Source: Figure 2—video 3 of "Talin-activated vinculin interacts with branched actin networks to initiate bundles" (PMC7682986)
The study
The authors use purified proteins, without cells, to ask how full-length human vinculin, switched on by a talin fragment (VBS1), affects actin networks of different organisation. Actin is grown from micropatterns printed on protein-repellent glass and coated with WASP-pWA, which activates the Arp2/3 complex to nucleate branched actin filaments.

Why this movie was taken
It shows the continuous (full) ring pattern, with actin, profilin, Arp2/3 complex and VBS1-activated vinculin, and no capping protein. Concentrations are 0.8 µM actin, 2.4 µM profilin and 100 nM Arp2/3; vinculin is given as 500 µM in the caption but 0.5 µM in the related figure. Two panels show the same field in widefield fluorescence: left, labelled actin (cyan); right, Alexa-488 full-length vinculin (green). The printed clock runs from 0 to 52 min; the methods say imaging began about 15 min after setup, so 0 min is probably not the start of the reaction. Scale bar 10 µm.

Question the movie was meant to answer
How are actin and vinculin arranged on and around the patterned ring, and does this change over time?

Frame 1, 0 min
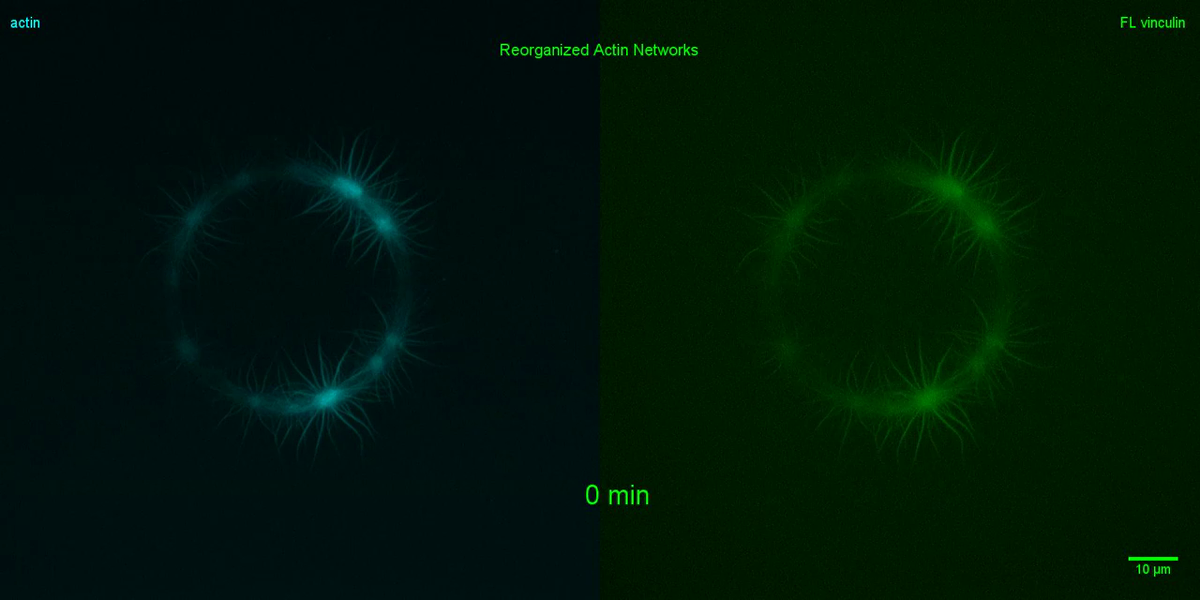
This is a cell-free actin network built on a continuous ring of WASP-pWA, which activates Arp2/3 to nucleate branches from the sides of existing filaments. Profilin-bound actin feeds the growing barbed ends while profilin limits spontaneous nucleation. Without capping protein, filaments can keep elongating and leave the dense branched band on both sides. Full-length vinculin is autoinhibited by head-tail contact. VBS1 binds the head and helps release the tail, which is known to bind filament sides and, by self-association, bundle them. The experiment asks how that crosslinking shapes a branched network when no myosin is present to pull on it.

At clock 0 the network is already assembled and uneven. Actin is concentrated in several dense foci along the ring, with faint stretches between them, and from the foci aster-like rays spread both inward and outward, some about 10 µm long. The rays are probably bundles with barbed ends outward, as in star-like bundles that fascin draws from Arp2/3 asters (PMC2538570), though polarity is not visible here. Vinculin marks the same foci and rays, so it is bound along actin in both the dense network and the protrusions. In the paper's vinculin-free ring, actin also starts as bright segments separated by gaps, so uneven nucleation alone can place foci. Those segments carry only a diffuse fringe, which suggests that vinculin is needed for the distinct rays rather than for the unevenness.

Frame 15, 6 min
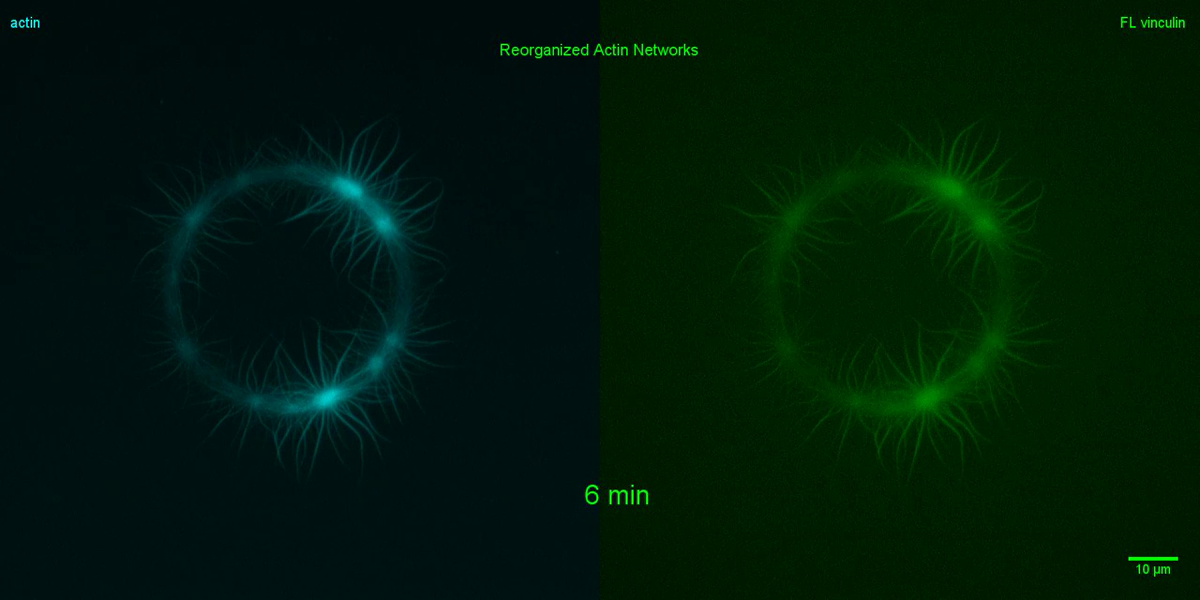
The network is still polymerising, and its first rays have begun to touch. Rays lengthen on both sides of the ring, their outer tips advancing roughly 3–5 µm in 6 min. That is about half what free barbed ends would be expected to manage in 0.8 µM actin; use of monomer, excess profilin or vinculin on the filaments could each explain it. Steady outward extension supports the earlier guess that barbed ends face outward.

The foci gain actin but stay where they were, so whatever set their positions acted before the movie began. Meanwhile actin fills in the weak stretches, especially along the arc opposite the brightest foci, making the ring more continuous. Arp2/3 nucleation is therefore probably still active there, which argues against those stretches simply lacking pWA.

Vinculin appears along the newly grown ray lengths, so it binds as filaments extend. Longer rays now curve, as expected of thin, flexible bundles. Beside the brightest foci a few outer rays arch over until their faint ends meet, while most rays remain separate.

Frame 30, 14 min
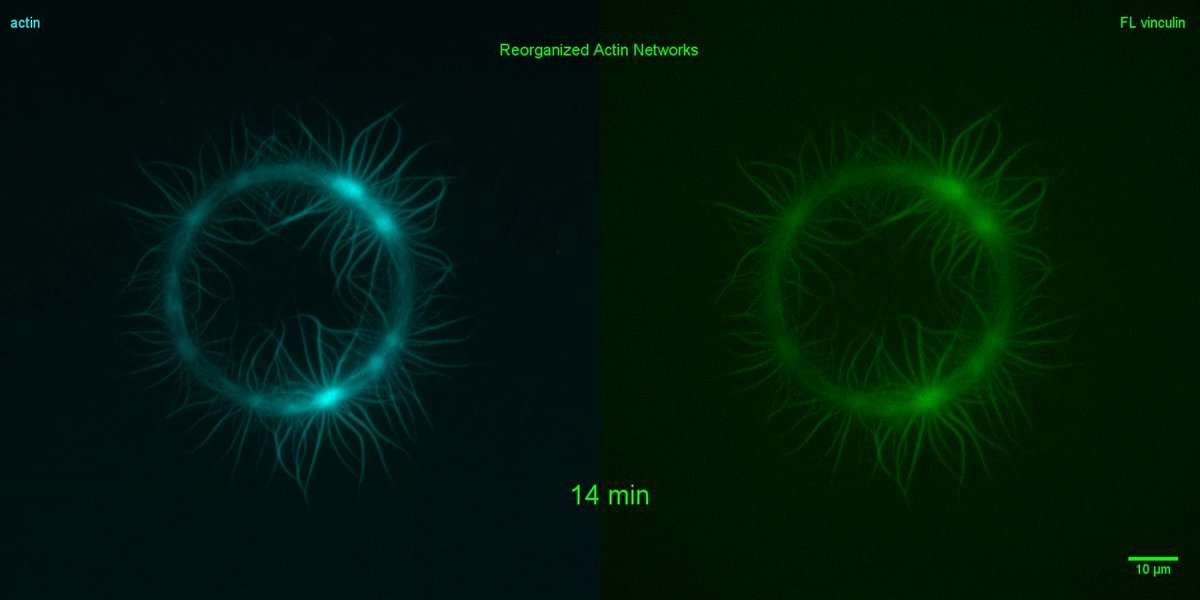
Polymerisation continues, and contacts between rays are spreading. Outer tips advance roughly another 3–6 µm in 8 min, close to the earlier pace, so the monomer supply is not yet exhausted. Rays also gain actin along their length, most clearly near the foci, probably because more filaments are growing into each bundle.

The first contacts have become clear loops. Beside the brightest foci, outer rays bend together at their far ends, while their bases stay apart and thin ends grow on past the meeting points. On the inner side, rays curve, hook and cross. Flexible ends probably swing into contact as they lengthen, and vinculin, present along these rays, could then hold them by tail-mediated crosslinking; simple overlap in projection is possible where rays only cross. In Arp2/3-fascin stars, too, filaments bundle once they are long enough to bend cheaply (PMC2538570).

The foci brighten without moving or fusing, and the weaker arcs gain actin too. Coalescence is therefore limited to the free ends so far, with the bases probably held by the dense, pattern-bound network.

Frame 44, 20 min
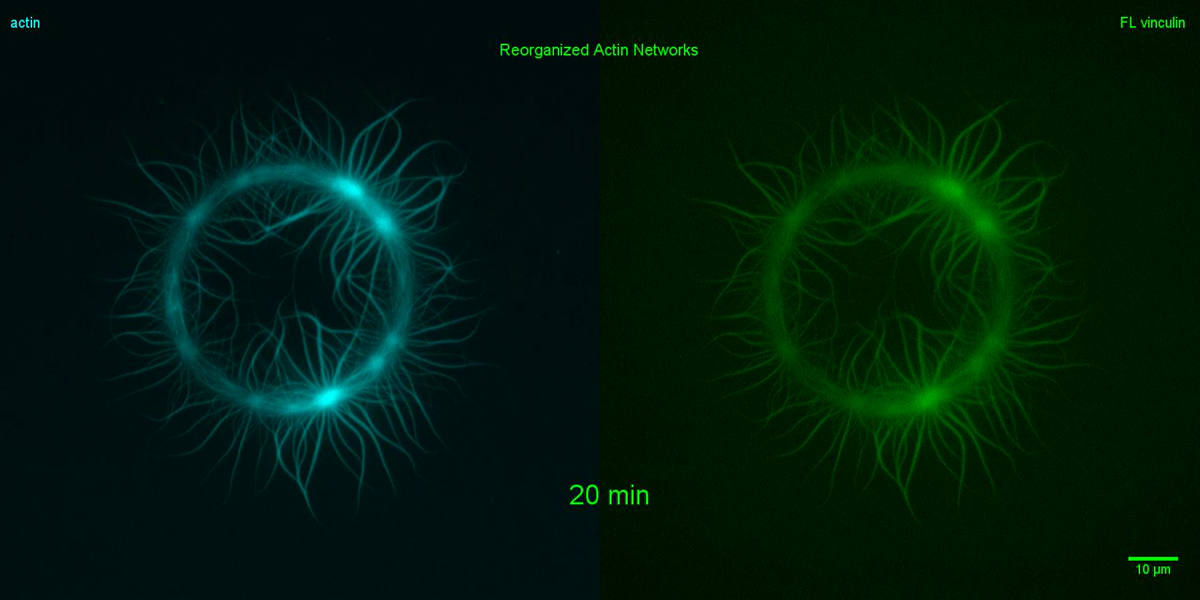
The network keeps polymerising, while the contacts made earlier between rays hold. Most outer tips advance about 2–5 µm in 6 min, with no clear slowing overall, so monomer is still available. Vinculin marks the new lengths too, so it is still loading onto growing actin.

The looped outer rays beside the brightest foci stay joined near their far ends, and the hooked and converging inner rays keep nearly the same shapes as they gain actin. Contacts lasting this long favour real attachment over chance overlap, probably through vinculin tails, although confinement near the surface could also limit movement. The joined rays have not visibly zippered toward their bases. Bending stiffness and well-separated, anchored roots probably oppose that, and there is no myosin to pull them together.

The foci stay in place and the ring remains continuous. The change is where the network is growing into empty space: inner rays extend across the centre, and a faint one from the brightest foci's side nears the hooked ray from the opposite focus. New growth is therefore adding links to an older framework that is largely fixed.

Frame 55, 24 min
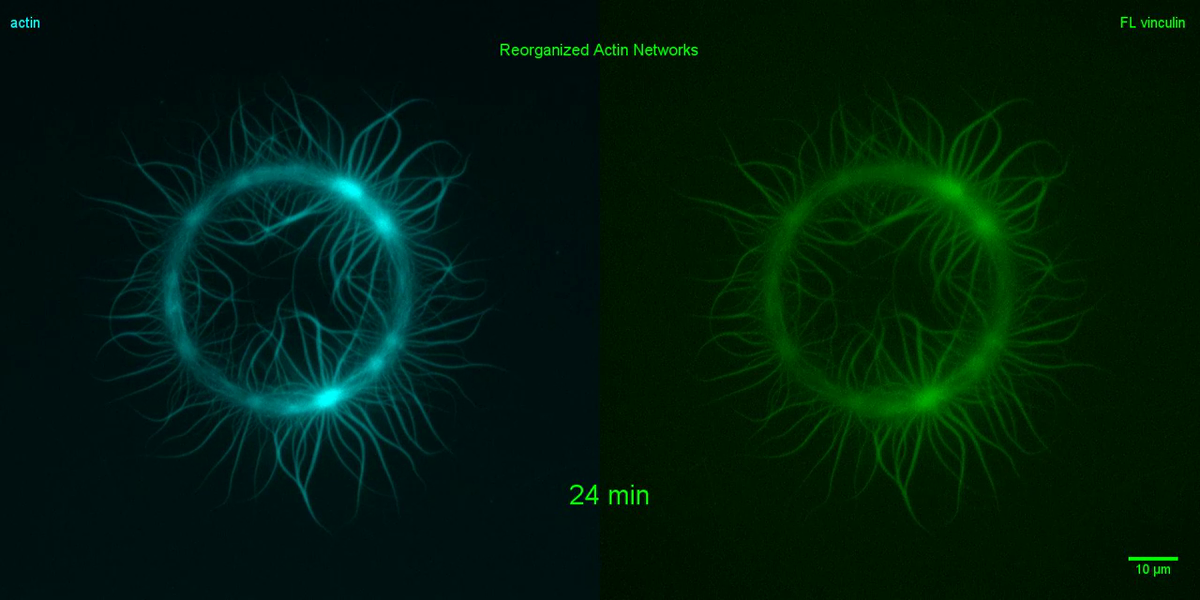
The network is still elongating at an unchanged pace and adding links inside the ring. The clearest outer tips advance about 1–4 µm in 4 min, mostly 2.5–3 µm, as before, so profilin-actin is not visibly running low.

Inside the ring, rays from separate stretches of the pattern meet at small nodes, notably where thick rays from the brightest foci reach thinner ones from the neighbouring arc. A long thin ray from the brightest foci's side has also crossed the centre to reach the hooked ray from the opposite focus. Filaments arriving from different directions should differ in polarity if their barbed ends lead, so vinculin is probably able to link them at varied angles. Its signal follows the thick rays, but does not by itself prove crosslinking at the nodes.

The nodes neither draw together nor pull the foci off the ring, and the outer loops stay open. Without myosin, these attachments appear to hold the rays in place more than they contract the network.

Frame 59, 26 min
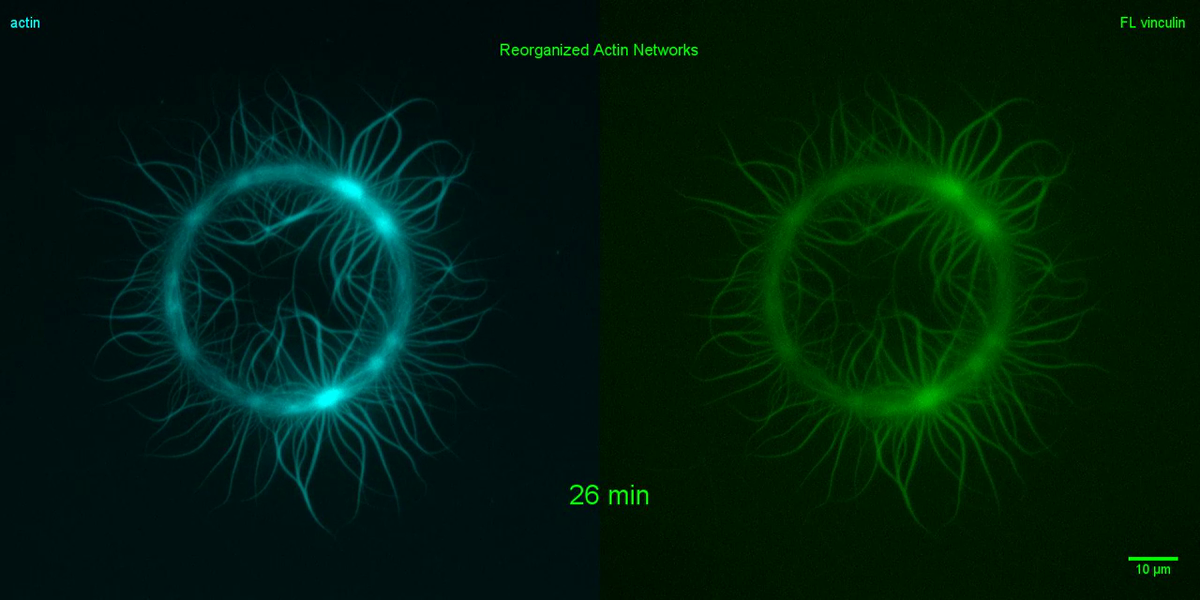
The network is still elongating within a framework that holds. The clearest outer tips advance roughly 1 µm in 2 min, close to the earlier pace, though so short a step near faint tips is a rough measure. Barbed ends therefore probably remain free and supplied with profilin-actin.

Below the focus opposite the brightest pair, the longest bundle and a neighbouring bundle have grown toward each other until their thin tips nearly touch, more than 20 µm from the ring. Their bases are well apart, so growth and bending alone can bring distant ends together.

The dense foci stay in place, the inner nodes keep their positions, and the established outer loops remain open. Vinculin stays along the same rays and foci, with no visible shift toward the nodes or tips. Individual vinculin molecules could still be exchanging on the filaments, which widefield images cannot show. Growth at the free ends is thus not pulling or pushing the established contacts into a new arrangement, as expected if the roots and junctions are held and no motor is generating tension.

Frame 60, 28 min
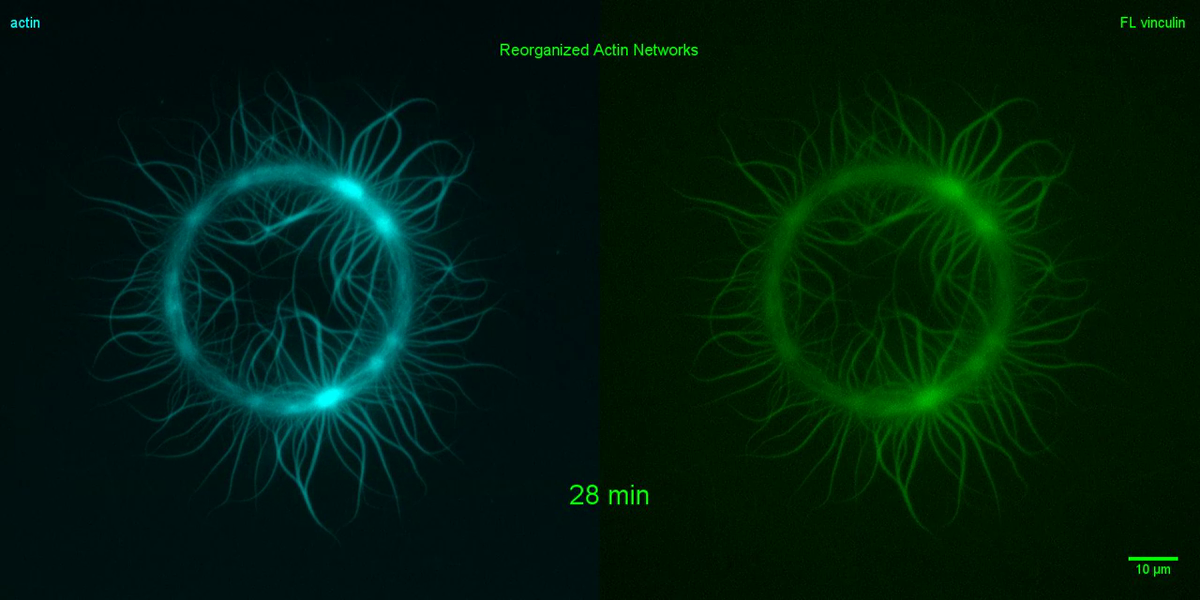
The network keeps elongating from its free ends, and a new distant contact forms. The clearest outer tips gain about 1–2 µm in 2 min, so the pace is unchanged and profilin-actin is still reaching growing barbed ends. Below the focus opposite the brightest pair, the two converging bundles now meet near their tips, closing a wide outer loop. Vinculin lies along both, so it could retain the contact, though overlap in projection cannot yet be excluded.

Beside the ring's outer edge, several rays meet at a small star-shaped node, and thin ends continue beyond it. Filaments are therefore probably linked along their sides, as expected for vinculin tails, leaving their ends free to grow past the junction.

Inside the ring, the long thin ray reaching from the brightest foci's side toward rays from the opposite arc keeps its bends, and so do the hooked rays. Contractile tension would tend to straighten them or draw the nodes together, and neither is visible. Vinculin remains along the same foci and rays, consistent with passive crosslinking, though its distribution alone cannot show which contacts it holds.

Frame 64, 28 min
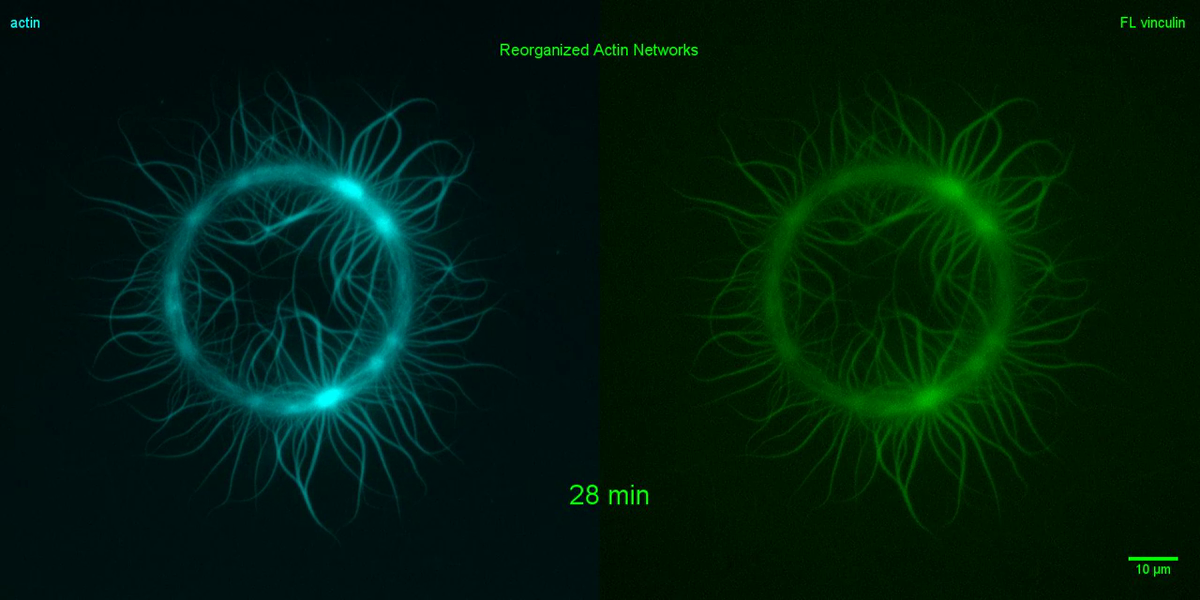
The system has not moved on: the clock stays at 28 min and every ray, loop and node matches, so this is the same moment held on screen. The lack of tip growth here therefore says nothing about monomer supply or stalled barbed ends.

The authors' label, "Reorganized Actin Networks", names the architecture built up by this time: dense foci within a continuous ring, with thick rays joined into outer loops and inner nodes. The paper's vinculin-free ring, labelled "Unperturbed", supports that reading: its actin leaves the ring as a diffuse fringe, without thick rays, loops or nodes. The bundled architecture therefore probably depends on vinculin. Foci and filling gaps occur without it. Vinculin lies along both the foci and the rays, as expected if it crosslinks throughout the network. Its foci stand out slightly less than actin's, but unbound vinculin in widefield and display scaling prevent reading that as fewer vinculins per filament.

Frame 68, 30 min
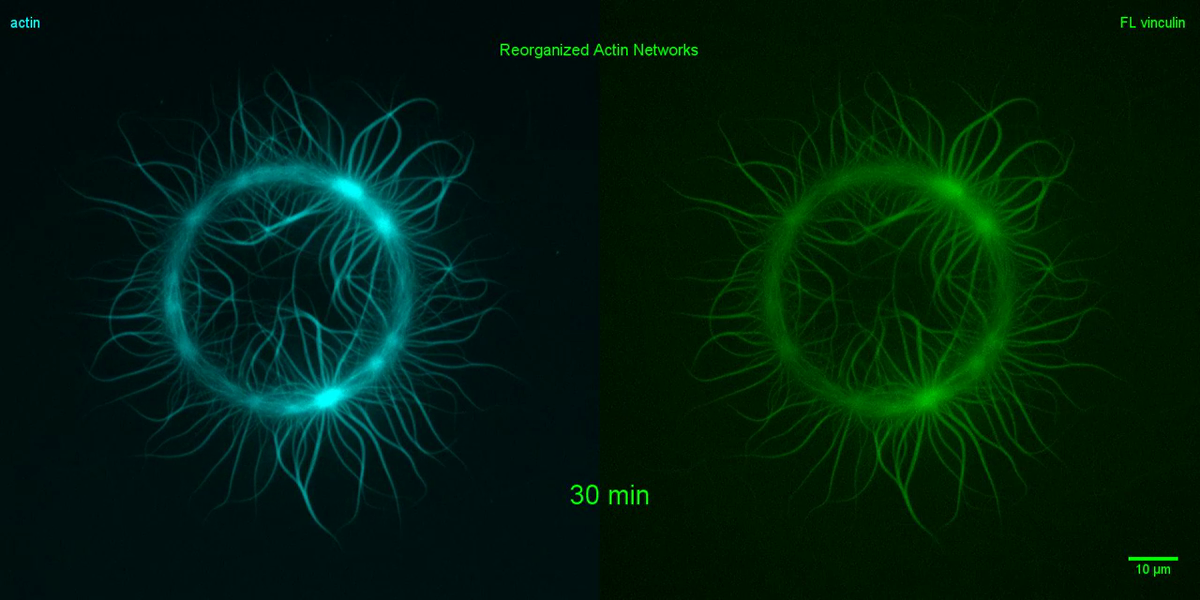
The network is still elongating at its free ends, and its junctions still hold. The clearest outer tips gain about 1–2 µm in 2 min, so barbed ends are probably still supplied with profilin-actin. The outer loops stay open, and the inner nodes and bent rays keep their places, so this growth is still not converted into contraction.

The ring's dense band now resolves into fine strands, some running along the ring from the foci, most clearly beside the focus on the arc opposite the brightest pair. Actin and vinculin both become crisper in this single step, while their signal between the foci keeps rising; a small focus change explains that better than a sudden rearrangement or loss of actin. The strands suggest that bundles also run along the pattern and link neighbouring foci. Vinculin crosslinking could align filaments this way, although dense branched growth confined to a narrow band might also do so.

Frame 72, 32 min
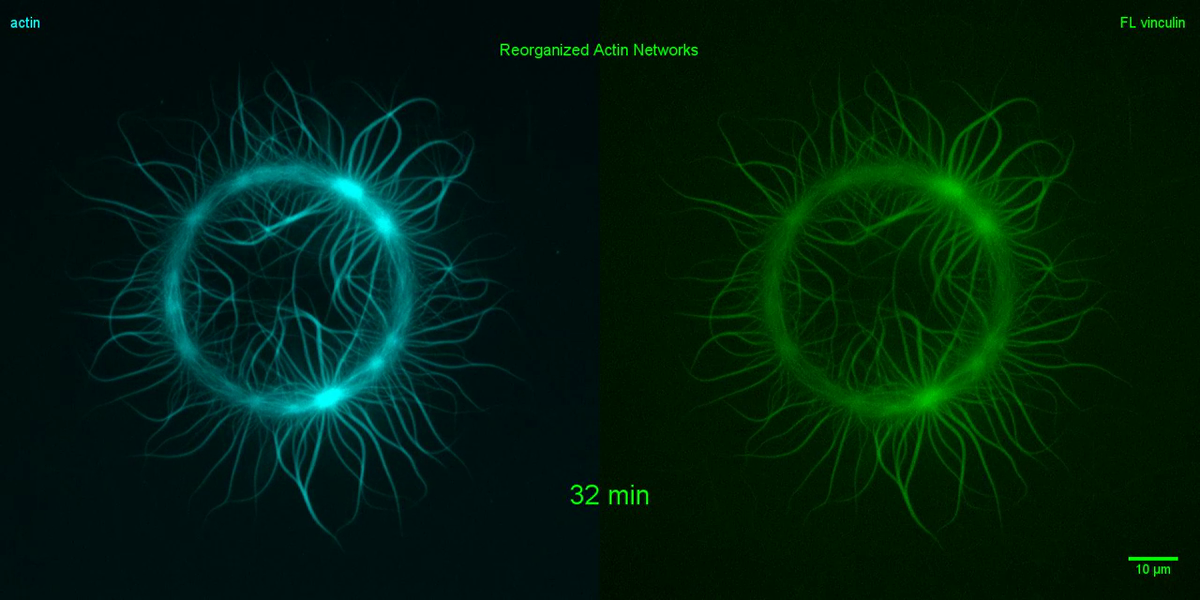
The network continues to elongate at its free ends without undoing its connections. The clearest outer tips advance about 1 µm in 2 min, some less and one nearly 3 µm, and vinculin reaches into the new lengths where they are bright enough to follow.

This pace has stayed near 0.6 µm per min since early in the movie. Continued depletion of the monomer pool should have slowed the tips, so depletion is unlikely to be why they grow at about half the expected free rate. A steady limit is more likely, such as vinculin on the filaments or excess profilin, with the surrounding solution resupplying profilin-actin. Faint tips make each short step uncertain.

The strands along the ring beside the focus persist, so they are probably real bundles rather than a momentary change of focus. The distant bundles below that focus remain joined, with a thin end growing on past their meeting point. The other outer loops, inner nodes and foci keep their places, so the crosslinked network still shows no contraction.

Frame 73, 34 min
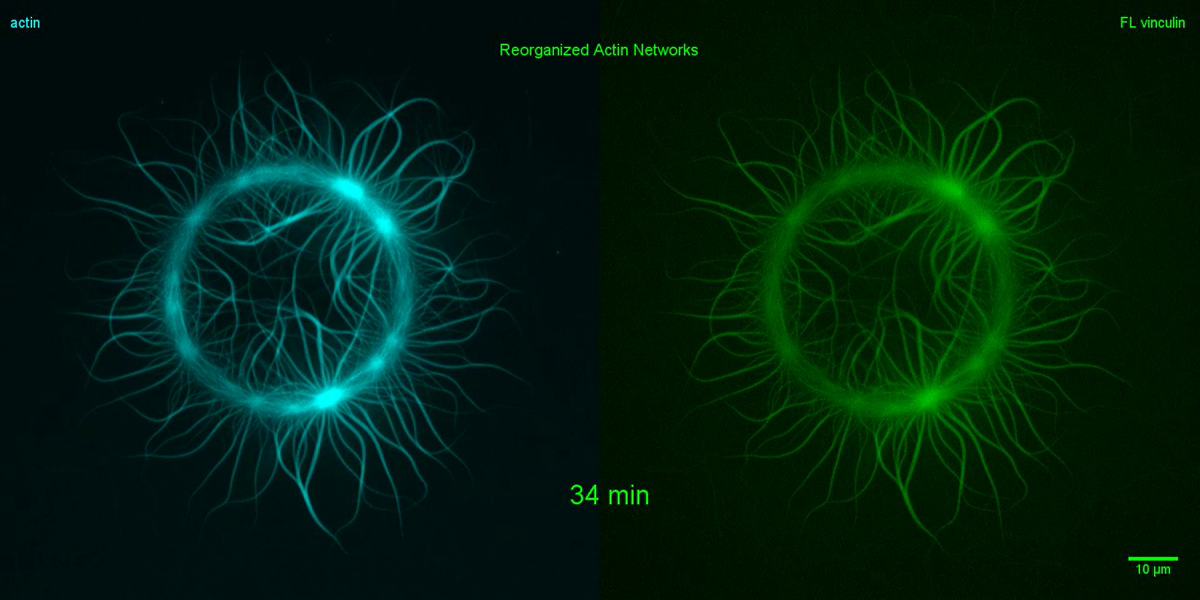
The network adds length at its free ends, while its crosslinked part stays put. The clearest outer tips, such as the longest ray below the focus opposite the brightest pair, gain about 1 µm in 2 min, so barbed ends are probably still being fed at close to the earlier pace.

Inside the ring, thin rays crossing the once-empty centre become slightly easier to follow, as expected if inward-growing filaments keep elongating toward the far side. Inner nodes, hooked rays and outer loops hold their shapes, and the foci neither move nor fuse.

Many rays are thick near their roots and taper to faint tips, with vinculin following the same taper. Their filaments probably end at different distances, with only the longest forming the tips. Thin tips should be the most flexible part of a ray, which fits contacts having formed mainly away from the roots.

